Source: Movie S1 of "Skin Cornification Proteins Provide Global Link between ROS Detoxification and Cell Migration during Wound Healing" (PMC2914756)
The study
The authors study small proline-rich (SPRR) proteins, known as precursors of the skin's cornified envelope, in human keratinocytes and skin equivalents. They use scratch wounds, shRNA knockdown and measurements of reactive oxygen species to test whether these proteins have a role in wound repair.

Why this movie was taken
It complements antibody staining of fixed cells by following an SPRR protein in living cells. OKF keratinocytes (OKF6/TERT-2, an immortal human line) were transiently transfected with pEGFP-SPRR1B, so green reports the EGFP-SPRR1B fusion protein; untransfected cells would not be seen. The paper mentions no red marker. Single panel, live imaging on an Olympus IX81 station, one image every 2 min for 200 min. No clock is printed, and the file has more frames than that interval implies, so some are repeats and time per file frame is uncertain. Scale bar 50 µm. The caption does not say whether this culture was scratched.

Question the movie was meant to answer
Where in living keratinocytes is the SPRR1B fusion protein found, and how does its distribution relate to the cells' shape and movement over time?

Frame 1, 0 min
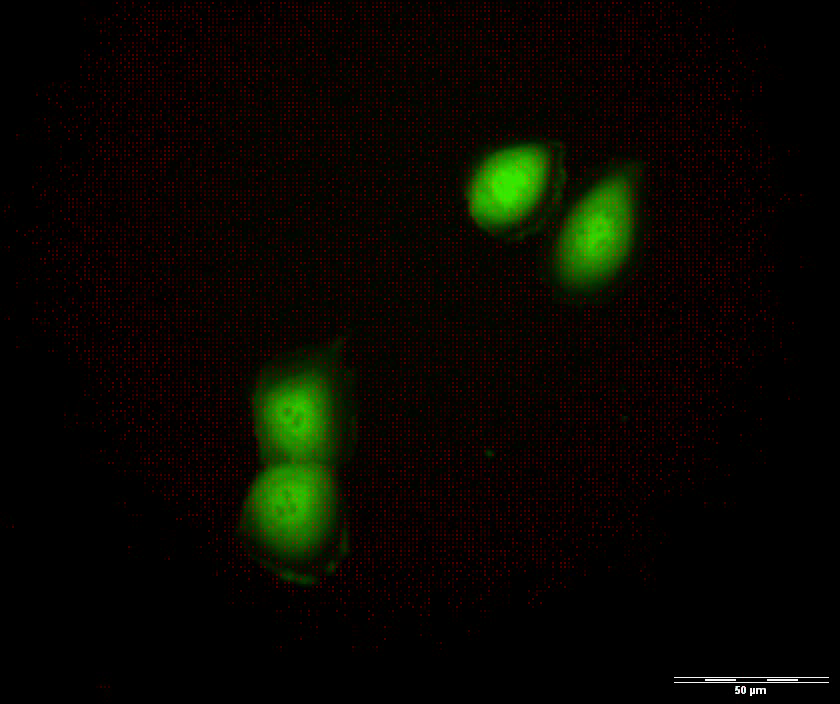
These are immortalised oral keratinocytes, epithelial cells that crawl by pushing out flat, actin-driven lamellae and that can also stratify and cornify. In differentiating epithelium, transglutaminases cross-link SPRR proteins into the cornified envelope beneath the plasma membrane. SPRRs are also induced by stress and injury, so the movie asks where SPRR1B sits in living cells and whether it redistributes as they change shape and move.

Four cells visibly express EGFP-SPRR1B; any untransfected neighbours are invisible, so these cells may not be as isolated as they look. The fusion protein fills the cell bodies, including the nuclear region, where small dark spots in at least three cells are probably nucleoli that exclude it. At roughly 37 kDa, it could probably diffuse through nuclear pores. The bright centres may partly reflect cell thickness, since thicker regions give more signal in widefield imaging.

The cells already look polarised. Two have thin, dim lamellae ending in a brighter rim, most clearly the lower cell of the touching pair, on the side away from its partner. That rim could be SPRR1B enriched at the edge, or simply a thickened, ruffling membrane holding more cytoplasm. One frame cannot show whether these edges are advancing.

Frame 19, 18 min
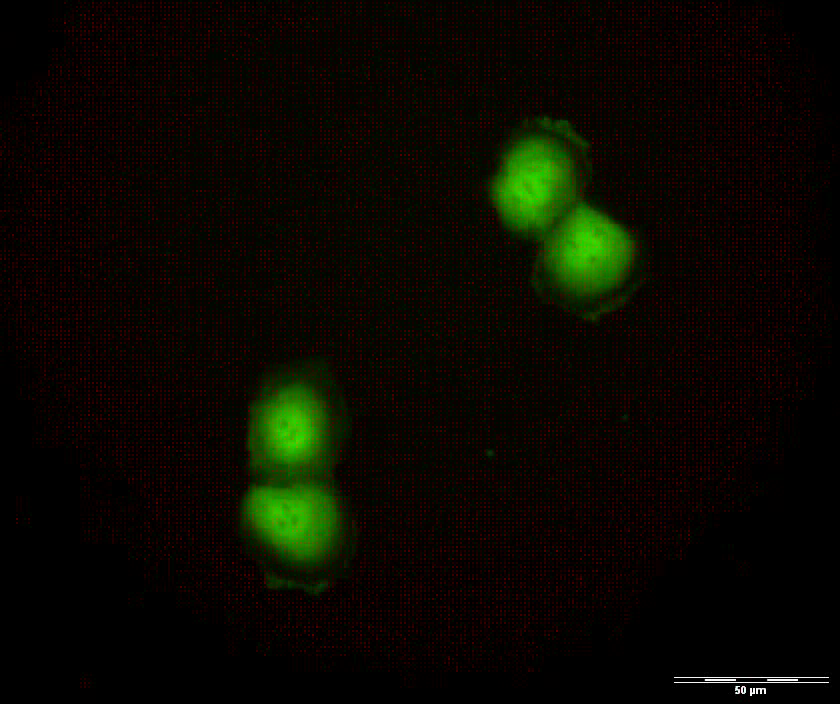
The upper two keratinocytes come together and then point their lamellae away from each other. The left cell's lamella first faces its neighbour, but ruffling shifts to the far side as the cell body moves closer. The right cell extends a lamella opposite its tapered end, which is probably a rear still adhering to the substrate. Between about 12 and 15 min that end retracts and the body becomes compact, much faster than the lamella spread, as expected when adhesions release under actomyosin tension. The opposed polarity could reflect contact inhibition of locomotion, but it is only one encounter.

In the lower pair, ruffling moves around the lower cell's free edge and back as both cells shift about 4 µm that way; the upper cell's pointed corner also retracts.

EGFP-SPRR1B now marks outer rims on three cells and moves with the ruffles, so the signal tracks active edges. Membrane folding could still explain it, and most of the protein remains in the cell bodies.

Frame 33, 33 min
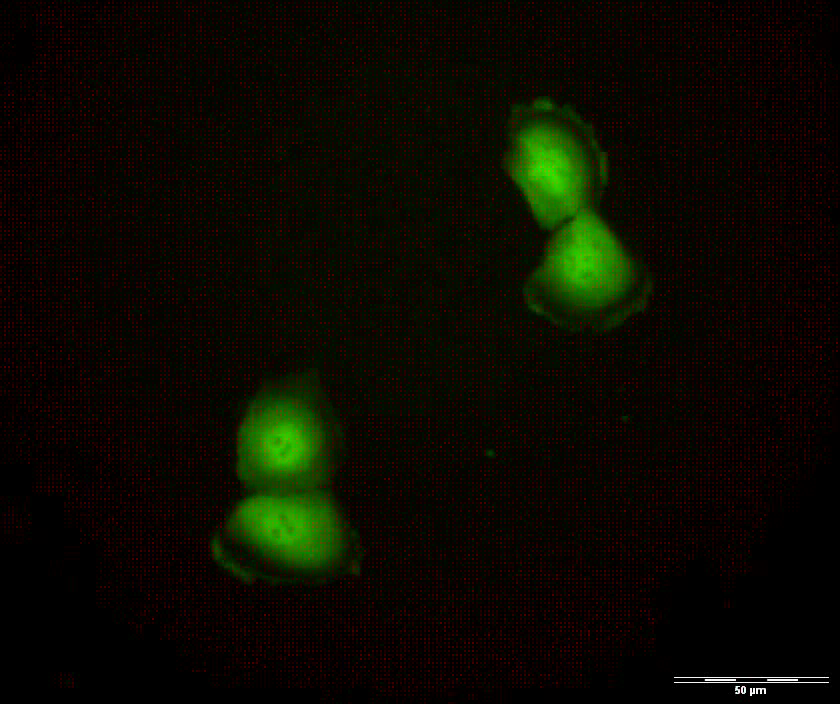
The upper keratinocytes now pull apart while still touching: their bodies move roughly 7 µm and 4 µm in opposite directions, each behind a broadening lamella. Both taper toward a narrow contact and the upper cell gains a straight flank, suggesting actomyosin tension against a remaining adhesion, perhaps a cadherin junction. This strengthens the contact-inhibition reading, though the cells have not separated.

The lower pair behaves differently. The lower cell's ruffles spread sideways into a wide fan, about 36 to 48 µm across, although its outermost edge does not advance. Its partner stays attached and shifts the same way, its far side drawn into a faint, rimless point. It is probably following, but whether it is pulled or crawling is unclear.

EGFP-SPRR1B outlines the three ruffling fronts but not that apparent rear or the cell contacts. This favours active edges over uniform membrane binding; folded, thicker membrane remains a possible explanation. The cell bodies, including the nuclear regions, still hold most of the signal.

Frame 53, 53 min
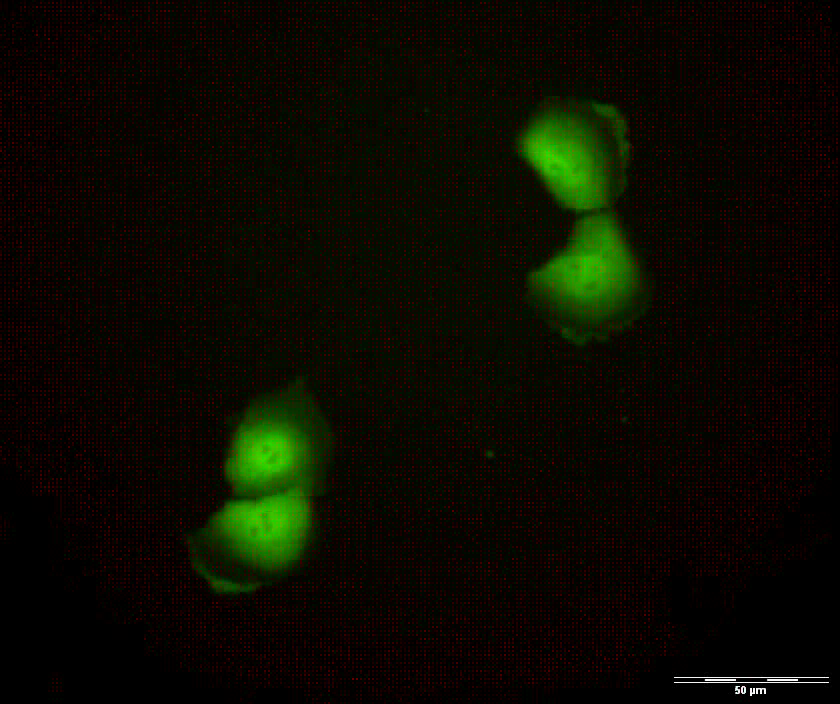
The keratinocytes now choose a side, narrowing broad lamellae into more one-sided fronts. In the lower pair, the leading cell withdraws one flank of its fan by about 16 µm, a little at a time, while the opposite front advances roughly 7 µm and the nuclear region follows by a similar distance. Rac-driven protrusion on one side with myosin contraction on the other would explain this turn. Its partner shifts about 5 µm the same way, still attached and trailing a rimless point, which strengthens the reading that it follows.

The upper pair stays joined although it keeps pulling apart: the nuclear regions, about 30 µm apart at 33 min, are now about 35 µm apart. The upper cell swings its ruffles to one side, moving that edge about 7 µm. The lower cell develops a concave flank between the contact and a pointed corner, as if tension spans two anchorages. The widening fits continued mutual repulsion, but the lasting adhesion means simple contact inhibition, in which cells part after meeting, has not played out.

EGFP-SPRR1B rims disappear from withdrawing flanks and persist on ruffling fronts, tying the rim signal to protrusion, although folded membrane could do the same.

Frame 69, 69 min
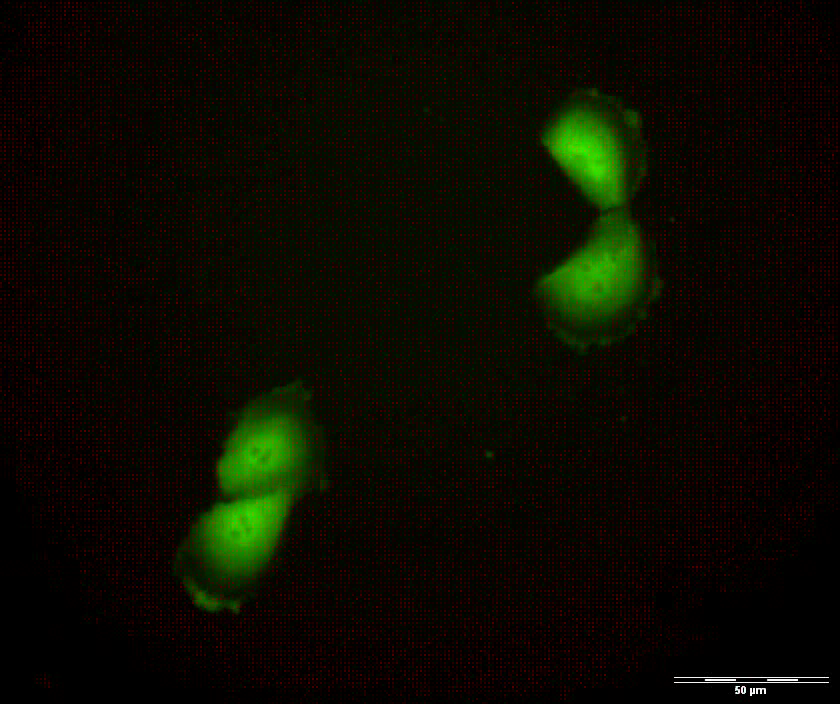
The upper keratinocytes now align their polarity while still attached, though they do not keep pace. The lower cell's ruffles spread from its far end onto the flank beside its partner's front, so both become fan-shaped with rimless rears. The upper cell's rear corner moves in about 9 µm, its front advances about 5 µm and its nuclear region about 8 µm; the lower cell's nuclear region moves only about 3 µm, and the contact shifts some 6 µm with them. Contraction along the rears probably balances Rac-driven protrusion in front. Shared direction across a lasting junction weakens simple contact inhibition and suggests coordination through adhesion, though a common external cue is possible.

In the lower pair, the leading cell straightens its withdrawing flank as its front and nuclear region each move about 7 µm. Its partner's trailing point becomes blunt and ruffled from about 59 min without advancing, and a small ruffle starts at its corner beside the contact by 69 min, so this follower can protrude for itself.

EGFP-SPRR1B appears in these newly ruffling rims but not along the rears, again matching protrusive activity. Most remains in the cell bodies.

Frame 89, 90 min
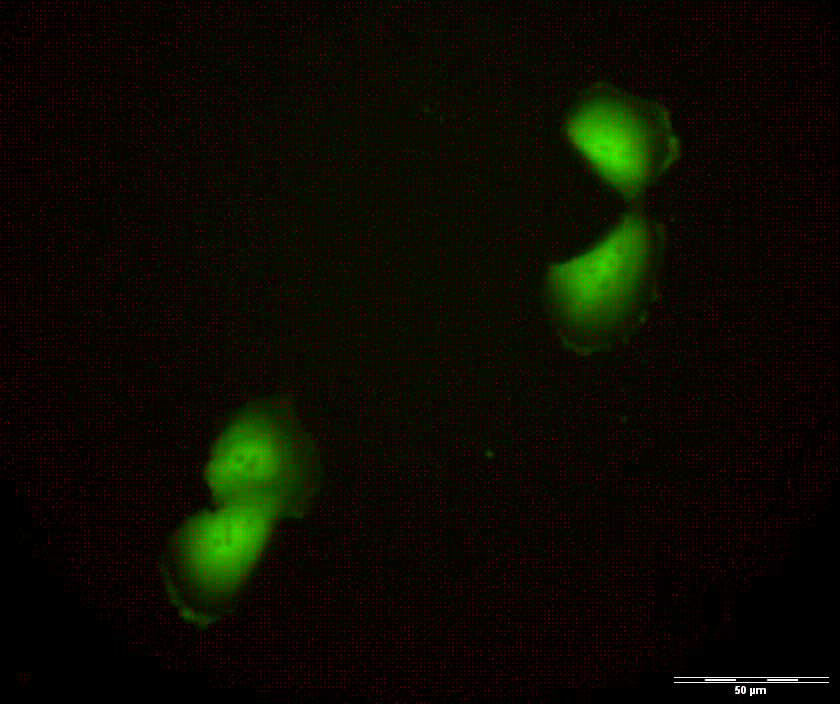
The upper keratinocytes keep moving the same way, the upper cell still faster, and the junction between them is being drawn out. The upper cell's front advances about 11 µm, with its nuclear region and rear corner following by roughly 7–9 µm. Its partner's front barely advances while its rear corner pulls in and its rear flank becomes more concave, suggesting that contraction there outpaces protrusion. From about 80 min their contact becomes a narrow, dim bridge that moves about 7 µm with them: adhesion still holds, probably under tension.

In the lower pair, the leading cell and its nuclear region advance about 6 µm. Its partner repolarises: the trailing point loses its ruffles and withdraws about 6 µm, while a dim lamella grows from the flank beside the shared contact and carries a ruffled rim by about 83 min. That corner advances some 6–7 µm and the nuclear region about 5 µm, so the follower is probably crawling as well as attached. The seam between the cells fades on the same side, perhaps because this lamella overlaps the leader.

EGFP-SPRR1B stays in ruffling rims, brighter than the thin lamella just behind, and leaves the withdrawing tip. Enrichment or folded membrane would both fit.

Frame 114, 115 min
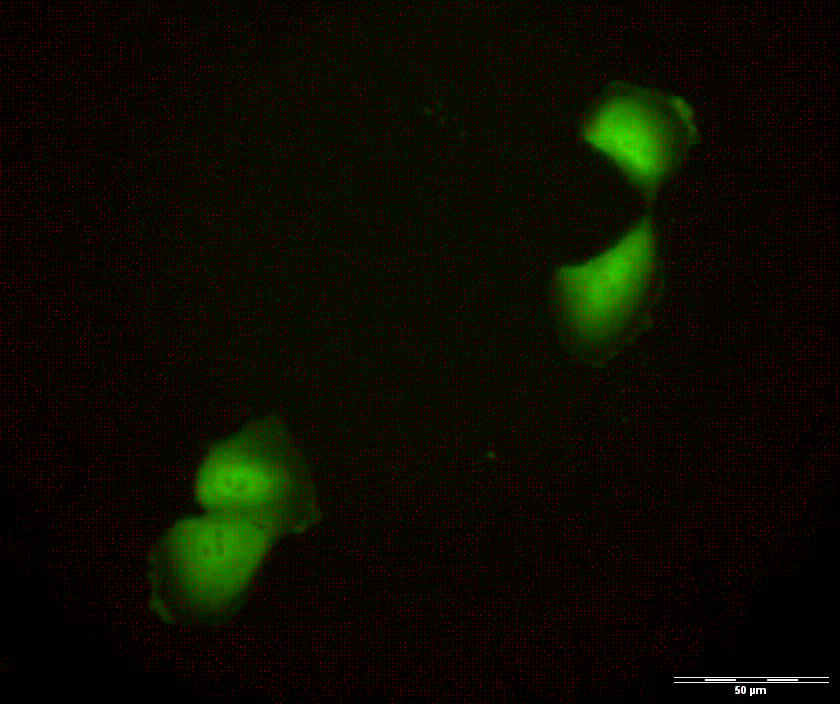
The lower pair closes up: the trailing keratinocyte moves faster than its leader, so towing alone is unlikely to explain its motion. Its nuclear region advances about 8 µm against the leader's 4 µm, mostly by about 102 min, and the rear point comes in about 7 µm. The ruffled corner beside the shared contact pushes on another 5 µm, so the follower probably generates its own traction, though junctional contraction could help. The leader's front is unstable: its tip ruffles and gains about 4 µm by about 105 min, then loses its rim and withdraws by as much, while ruffling moves to one flank, which nets about 4 µm. Protrusion without lasting adhesion would give this.

In the upper pair, the upper cell's front and rear corner each move about 6 µm, whereas its partner's front does not advance, although its nuclear region comes forward about 4 µm. The partner's lamella beside the contact withdraws by about 98 min, and the bridge thins to a strand but holds, consistent with rising tension on a lasting adhesion.

EGFP-SPRR1B persists at the follower's ruffled corner and leaves the leader's withdrawing tip, linking rim signal to active ruffling; membrane folding remains possible.

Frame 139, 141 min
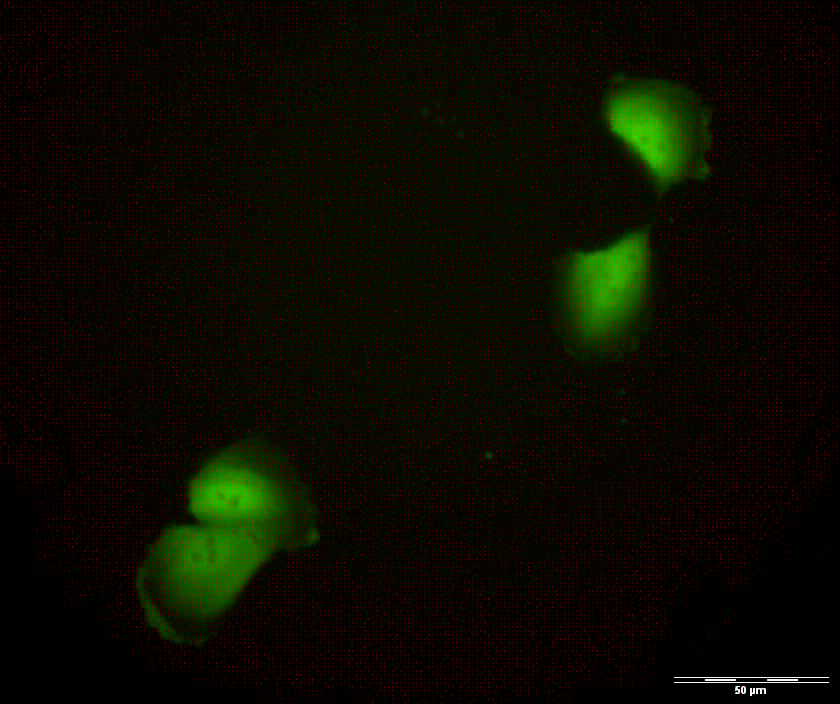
The upper keratinocytes strain their contact close to failure. The upper cell spreads its ruffles from one corner along the whole front and rebuilds a lamella beside the contact, while its front advances about 4 µm and its rear flank about 6 µm. Its partner makes a brief effort the other way: its far end pushes out about 3 µm behind a fresh ruffled rim by about 119–126 min, then loses its ruffles and withdraws some 5 µm by 141 min, while its front flank comes in about 3 µm. Failing protrusion, with contraction persisting, would explain its compaction. The strand between them becomes almost undetectable by 141 min. It may have broken, but it could simply be too thin to show, and neither cell has recoiled clearly.

The lower pair now moves together: both nuclear regions advance 4–5 µm, and the follower's ruffled corner advances about 5 µm as its rear withdraws about 7 µm. The leader resumes ruffling at its tip by 119 min and nets about 6 µm there, though unevenly.

EGFP-SPRR1B forms a broad arc on this renewed front and fades from the stalled cell's rim, so the rim signal appears reversible. Membrane folding remains possible.

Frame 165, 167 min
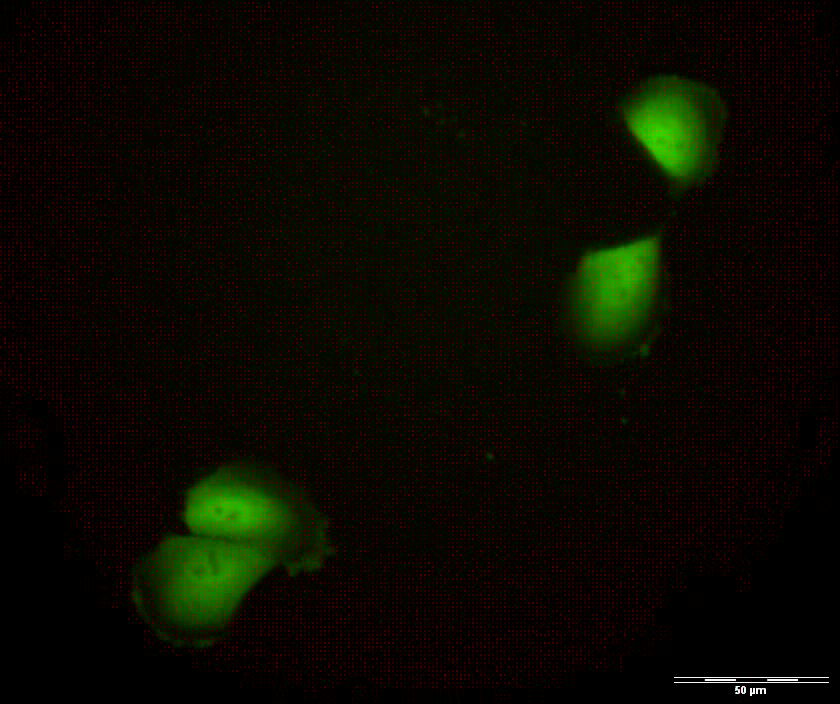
The upper keratinocytes may no longer be linked: the strand between them fades into the background by about 150 min, and the dense cell bodies drift from about 18 to 21 µm apart. Neither recoils, and both move the same way, the upper nuclear region by about 5 µm and its partner's by about 3 µm, so either a tether too thin to show persists or each cell simply keeps its own polarity. The upper cell's front gains about 5 µm, mostly by 150 min; its rear corner withdraws about 5–6 µm, mainly after 158 min, and its concave rear straightens. Protrusion followed by delayed adhesion release and contraction would explain that order. The partner regains a ruffled flank opposite its withdrawing side, so its stall was temporary.

The lower follower broadens its ruffled corner and advances it about 7–8 µm as its rear withdraws about 8 µm. The leader's tip makes no net advance although both nuclear regions move 4–5 µm, compacting the pair.

EGFP-SPRR1B marks the renewed ruffles, but the upper cell's bright patches give way to a thin, even rim without its front collapsing. Much of the rim brightness may therefore reflect membrane folding.

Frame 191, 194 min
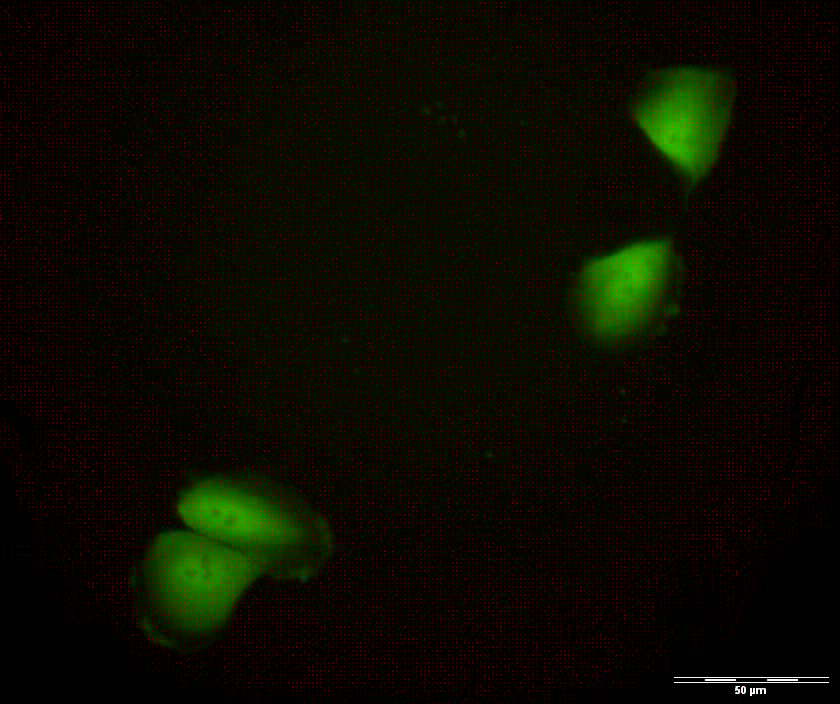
The upper keratinocytes draw further apart while each reorganises its front. The upper cell pushes its leading corner, on the side away from its partner, about 6 µm forward and its nuclear region follows by roughly 4 µm, but it loses the lamella beside its partner, becoming wedge-shaped with straight flanks. From about 181 min its rear draws into a fine tail aimed at the partner's tip. A tether under tension would do this, but so would a retraction fibre still stuck to the substrate, and no signal bridges the remaining gap. The partner's ruffles climb from its far end to the flank facing the shared direction of travel; that flank gains about 5 µm while the old end withdraws about 4 µm, so protrusion and retraction again relocate together.

The lower pair is less coordinated: the leader's nuclear region moves about 3–4 µm forward, whereas the follower's barely moves. The follower narrows as its upper edge withdraws about 3 µm, and its jagged ruffles settle into a smoother arc.

EGFP-SPRR1B follows the partner's relocated ruffles and leaves its withdrawing end, while most remains in the cell bodies, including nuclear regions. True edge enrichment and membrane folding remain indistinguishable without a volume or membrane marker.

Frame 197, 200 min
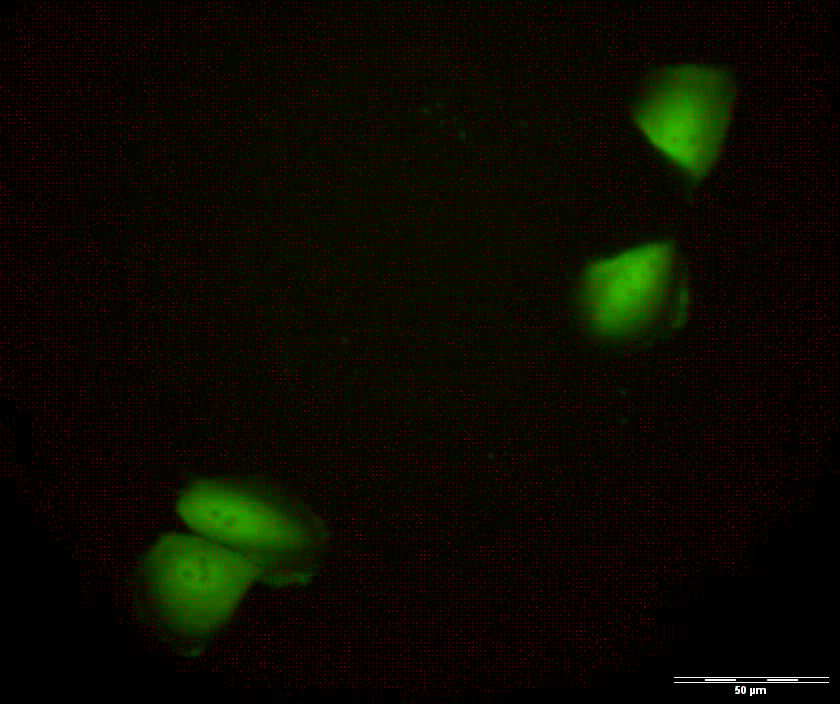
The keratinocytes redistribute protrusion along their edges while their nuclear regions stay almost still, showing that ruffles can reorganise within minutes without moving the cell body. In the upper pair, the partner's scattered flank ruffles join by about 198 min into a continuous rim beyond a dim lamella. That edge gains about 2 µm as the opposite, far end withdraws 2–3 µm, continuing its turn. The other cell hardly moves and keeps its fine tail, so a persisting tether remains plausible, though no continuous link is visible.

In the lower pair, the leader's ruffles shift from its outer flank to its tip, which advances about 3 µm, while the follower's fade from its broad arc and concentrate at the corner beside the contact. Local switching of Rac-driven actin assembly probably underlies both changes.

EGFP-SPRR1B again tracks active ruffles, with a large pool remaining in the cell bodies. The movie therefore supports dynamic localisation at protrusive edges, but not specific membrane binding or a requirement for SPRR1B in migration.

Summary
Keratinocytes crawl by coupling protrusion at ruffling lamellae to contraction and adhesion release at the rear, and cell contacts bias where each happens. The upper two cells met by 18 min and polarised away from each other. They pulled apart yet stayed attached, and by 69 min both fronts faced the same way. This weakened my early contact-inhibition reading. The upper cell outpaced its partner throughout, moving about 58 µm net against some 20 µm. Their contact narrowed to a bridge (80–90 min), then to a strand that faded into background by about 150 min. Whether it broke or only became too thin to see is unresolved; neither cell recoiled.

The lower pair stayed together. The leader turned its broad fan into a one-sided front by 53 min, while the follower trailed a rimless point. From about 70–83 min the follower grew a ruffled lamella beside the contact, and by 115 min it had closed up on the leader. Protrusion kept relocating, advancing and withdrawing until 200 min. EGFP-SPRR1B followed these ruffles, above a large pool in the cell bodies. Rac and myosin control is inferred, not seen.

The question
The movie answers it partly. EGFP-SPRR1B fills the cell bodies, including the nuclear regions, and appears at the outer rims of lamellae (0, 53 and 90 min). The rim signal appears where ruffles form and leaves edges that stall or withdraw: straight rears lack it at 90 min, the leader's tip loses it as it withdraws (105–115 min), the follower's ruffles carry it at 167 min, and the partner's relocated edge carries it at 200 min. Its distribution therefore changes reversibly with shape and movement.

The movie does not show whether SPRR1B is enriched there or simply fills thick, folded membrane. The upper cell's thin, even rim at 167 min supports a folding contribution. Without free EGFP, a membrane marker or knockdown here, membrane binding and any role in migration stay open.

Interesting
1. Lasting contacts may coordinate polarity. The upper pair faced the same way while joined; the upper cell travelled roughly opposite to the lower pair and its partner took a third course, so one field-wide directional cue is unlikely. In neural crest, N-cadherin contacts lower Rac1 at the contact and raise it at the free edge (PMC2913244); whether OKF cells do the same is unknown. Confidence is moderate, with only two pairs and invisible neighbours. Imaging labelled E-cadherin, cutting the strand by laser while it is visible, or blocking cadherin would test this; recoil would show tension.

2. The follower probably generates its own traction. It ruffled beside the contact from about 83 min and gained on its leader (mostly 90–102 min). This could reflect active crawling beneath or beside a neighbour, but junctional contraction could contribute. Confidence is moderate. Traction force microscopy with a Rac activity sensor could separate the two.

3. EGFP-SPRR1B remains in the nuclear region, apart from dark, probably nucleolar, spots. It may enter by diffusion, being smaller than the often-cited 40–60 kDa limit (PMC9437005), or have a nuclear role; the related SPRR2A is found in both nucleus and cytoplasm of cholangiocarcinoma cells (PMC3495018). Confidence is high for the pattern, moderate for true nuclear location in widefield, and low for function. Confocal imaging, photobleaching recovery, free EGFP and fractionation of endogenous SPRR1B would help.

